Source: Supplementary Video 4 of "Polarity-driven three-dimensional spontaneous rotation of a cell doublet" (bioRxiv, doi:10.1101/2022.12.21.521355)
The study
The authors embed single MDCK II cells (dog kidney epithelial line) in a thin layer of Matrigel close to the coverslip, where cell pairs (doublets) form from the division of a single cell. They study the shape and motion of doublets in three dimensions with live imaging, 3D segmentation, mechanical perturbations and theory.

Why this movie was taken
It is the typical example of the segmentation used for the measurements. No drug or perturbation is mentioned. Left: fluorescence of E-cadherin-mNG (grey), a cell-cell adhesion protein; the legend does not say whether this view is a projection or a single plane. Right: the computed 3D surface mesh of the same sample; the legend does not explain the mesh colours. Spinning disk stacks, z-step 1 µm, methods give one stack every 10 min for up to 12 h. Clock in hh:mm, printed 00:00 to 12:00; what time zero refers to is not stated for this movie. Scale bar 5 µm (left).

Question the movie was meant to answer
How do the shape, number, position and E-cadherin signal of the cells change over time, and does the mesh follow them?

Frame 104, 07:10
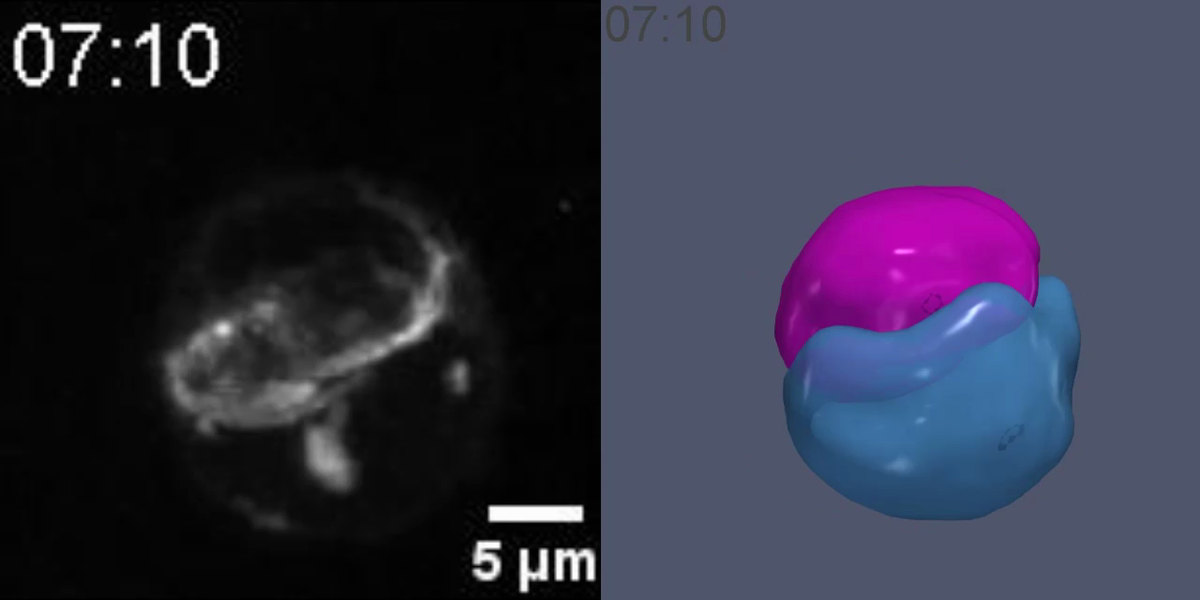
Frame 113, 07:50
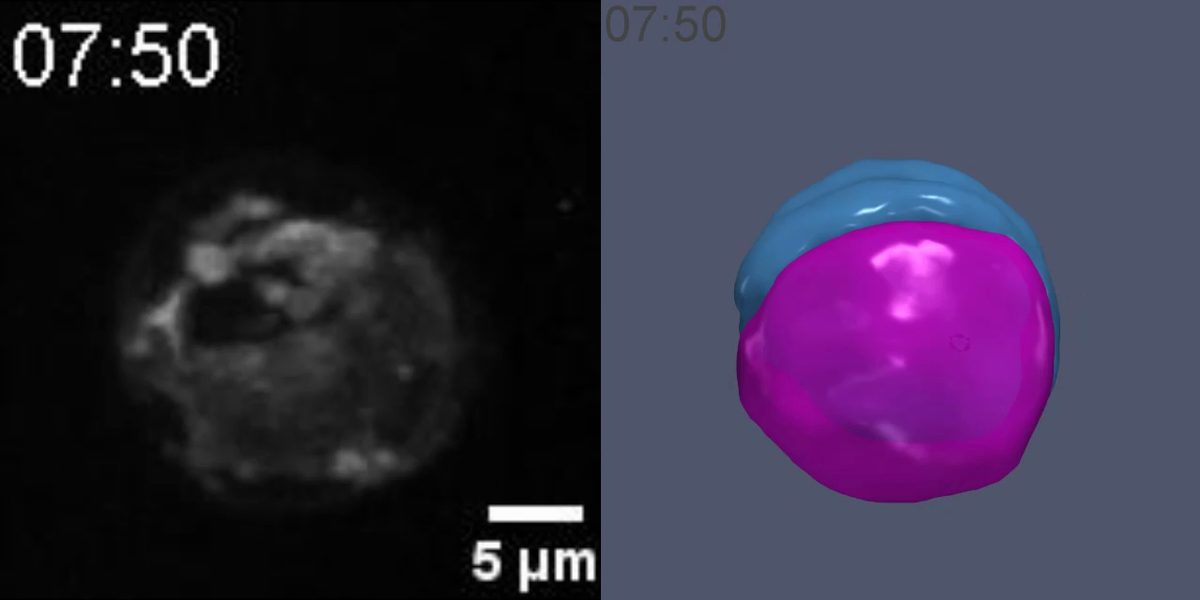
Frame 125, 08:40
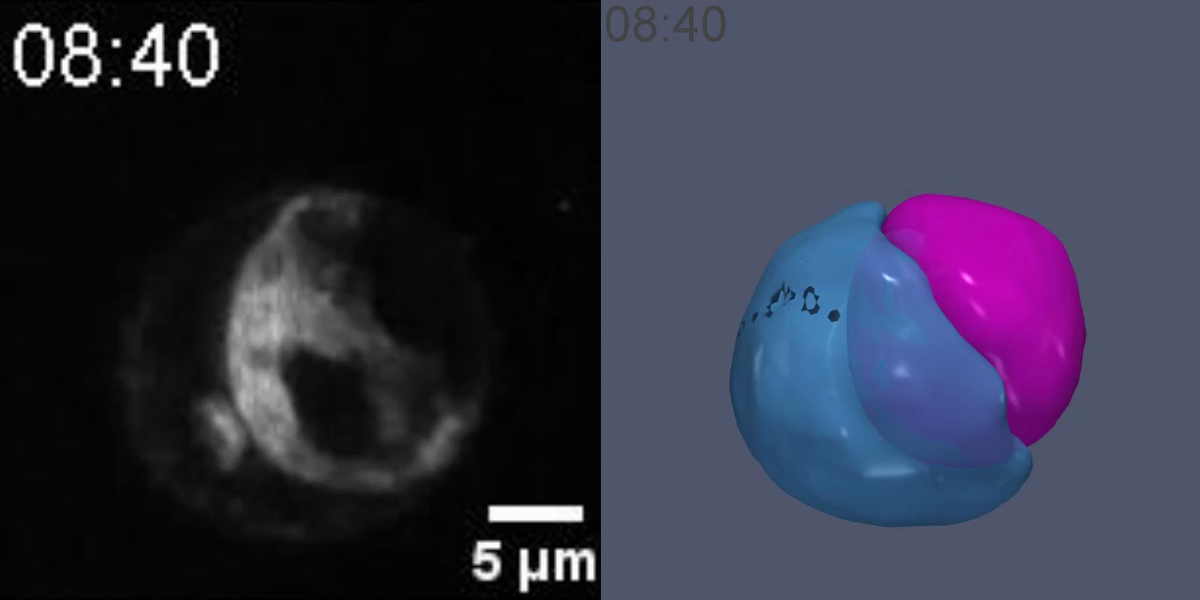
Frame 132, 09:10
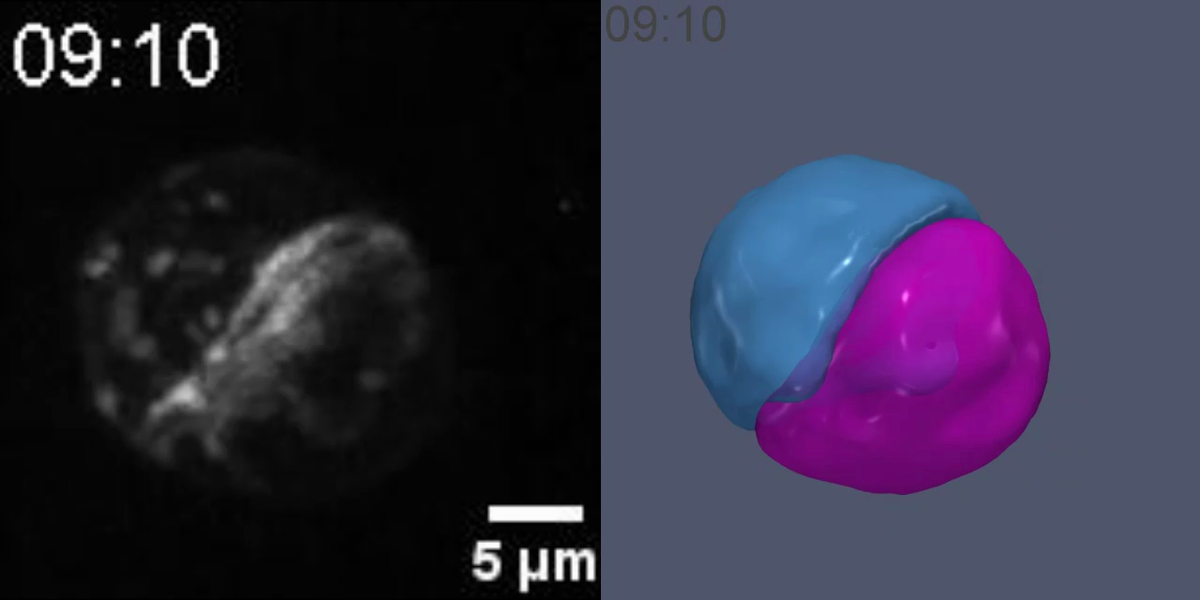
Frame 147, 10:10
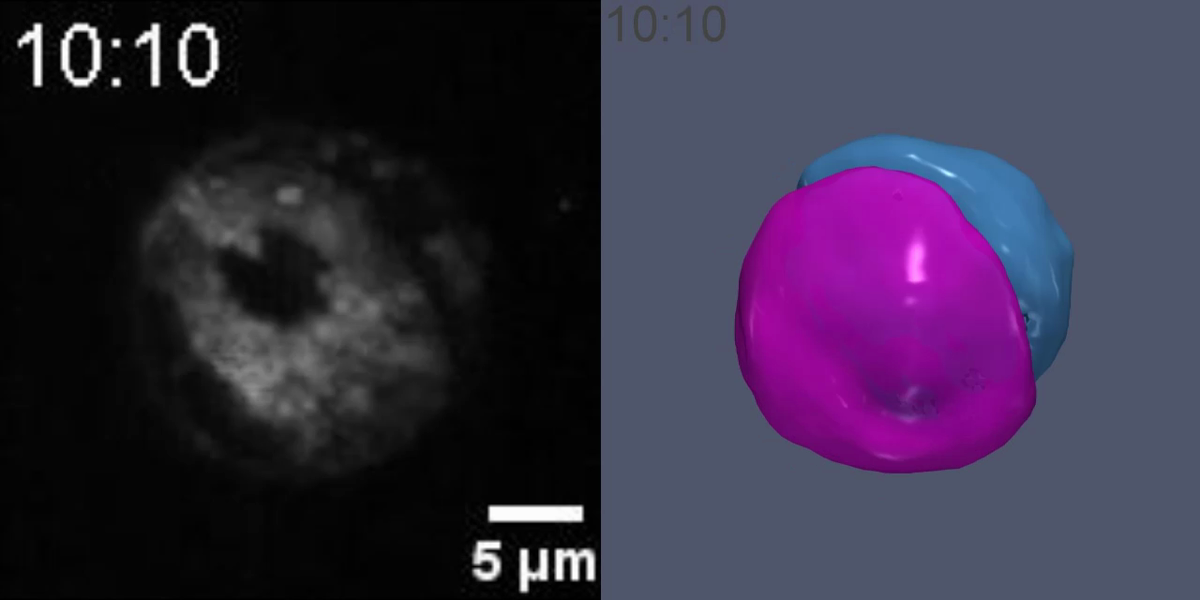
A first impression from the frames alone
Rotation changes regime: a fast tumble about an axis in the view plane becomes a slow spin about the view axis. Seen in the frames: until about 08:20 the daughters repeatedly pass in front of and behind each other. From about 08:40 the contact mainly swings within the view plane and the rate falls to about one third. Established: the optical axis of such a microscope is normally perpendicular to the coverslip, so the axis has reoriented from roughly parallel to roughly perpendicular to the glass. Inference: this could be intrinsic (traction sites relocating in the daughters), mechanical (gel remodelling or stiffness near the glass) or a slow wander. The drop in rate with the change of axis suggests the two may be linked.

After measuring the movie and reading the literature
Cell pair slows threefold without changing axis
In one filmed pair of kidney cells spinning in a gel, the rotation drops to about one third of its speed some seven hours after division, but the large tilt of its axis came four hours earlier, so the slowdown is not a switch of axis.

First the limits: depth above the glass, gel deformation and myosin cannot be measured in this movie, so no cause is tested; and 0 of 8 other long records in Video 2 clearly show an equally abrupt fall. All that follows concerns one doublet.

Two daughter cells of one MDCK cell rotate in Matrigel. The first reader saw a fast tumble with its axis in the view plane turn, at about 08:20-08:40, into a slow spin around the view axis, and suspected that the turn and the slowdown are linked.

The slowdown is real. With the joining line of the daughters rebuilt from the mesh and the authors' own definition of rotation, the rate is 0.90 rev/h at 04:10-08:10 and 0.30 after 09:00, best step at 08:20. Raw E-cadherin images show the same fall without the mesh. Ten degrees of added noise leave it; twenty degrees weaken it to 1.7-fold. The slow phase hides no turning around the joining line: over 15 views at 09:20-12:00 the lumen is best fitted by zero spin, and the contact's texture agrees in 8 usable steps, 0-14 degrees each.

The axis change is a different event. The axis lay in the view plane only until about 04:00. By 04:20 it had swung about 55 degrees to an oblique direction, and the pair kept full speed for four more hours. Across the slowdown the mean axis moved 10-15 degrees, slightly towards the view axis (42 to 31 degrees), so a weak link is not excluded; but speed and axis direction do not correlate. The absolute angles carry 10-15 degrees of uncertainty.

The paper covers most of this. It says that the axis drifts without preferred direction and plots speed and axis for 14 doublets. This pair is panel 6 of Video 2, probably Doublet 5 of Ext. Fig. 2, and by eye supplies Fig. 2e: 0.7 and 1.0 rev/h in the fast phase, 0.1 with a flat contact at 11:10. The text calls the speed roughly constant for ten hours; this doublet departs from that, though the plots show it. Panels 1 and 4 of Video 2 decline gradually, others little or late. Random reorientation with fluctuating speed is also known in rotating spheroids (PMC10039078).

Why the pair slows is open: a maturing motor, the surroundings or chance would all fit. Following myosin polarity through such a slowdown would decide.

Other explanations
1. Axis switch causes the slowdown. For: axis 11 deg nearer the view axis after it. Against: the 55 deg turn came 4 h earlier and speed stayed high. 0.08.
2. Apparent slowdown from hidden spin about the joining axis. Against: lumen track and interface pattern, zero to 14 deg per 10 min. 0.02.
3. Segmentation or estimator artefact. Against: mesh-free E-cadherin change gives the same fall. 0.02.
Causes of the slowing, all untested and not exclusive: gel stiffening, contact with glass or light damage (panels 8 and 12 keep going under similar imaging), about 0.25; maturation after division (Fig. 1g average declines after about 400 min; but a lumen is already visible from about 05:10 at full speed), about 0.4; chance fluctuation, about 0.35.

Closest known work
Source preprint 10.1101/2022.12.21.521355 (opened): same doublet, speed and axis drift plotted for 14 doublets. Left as new: only the timing in this doublet (fall without large axis turn), not discussed there.
PMC10039078 (opened in passages): rotating spheroids in gel; angular speed over time, axis 'commonly stable, but undergoes random reorientations'. Differs: many cells, no late slowdown in the passages read.
PMC4686989 (abstract in search only): planar model of coherent rotation.
Earlier MDCK cyst and breast acinus papers cited by the source were not found in my searches and not read.

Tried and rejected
Axis change as cause. Hidden spin; unrolled lumen position between 10:30 and 11:40 seemed to jump, so I ran the along-edge lumen test, which does not depend on the lumen's depth offset, and found no spin. Missing or spliced time points. Bleaching or size change. Estimator noise and tilt bias. Matching my vector to the plotted trajectories was not decisive, sign convention unknown. Not possible here: depth above the glass, gel beads, myosin.

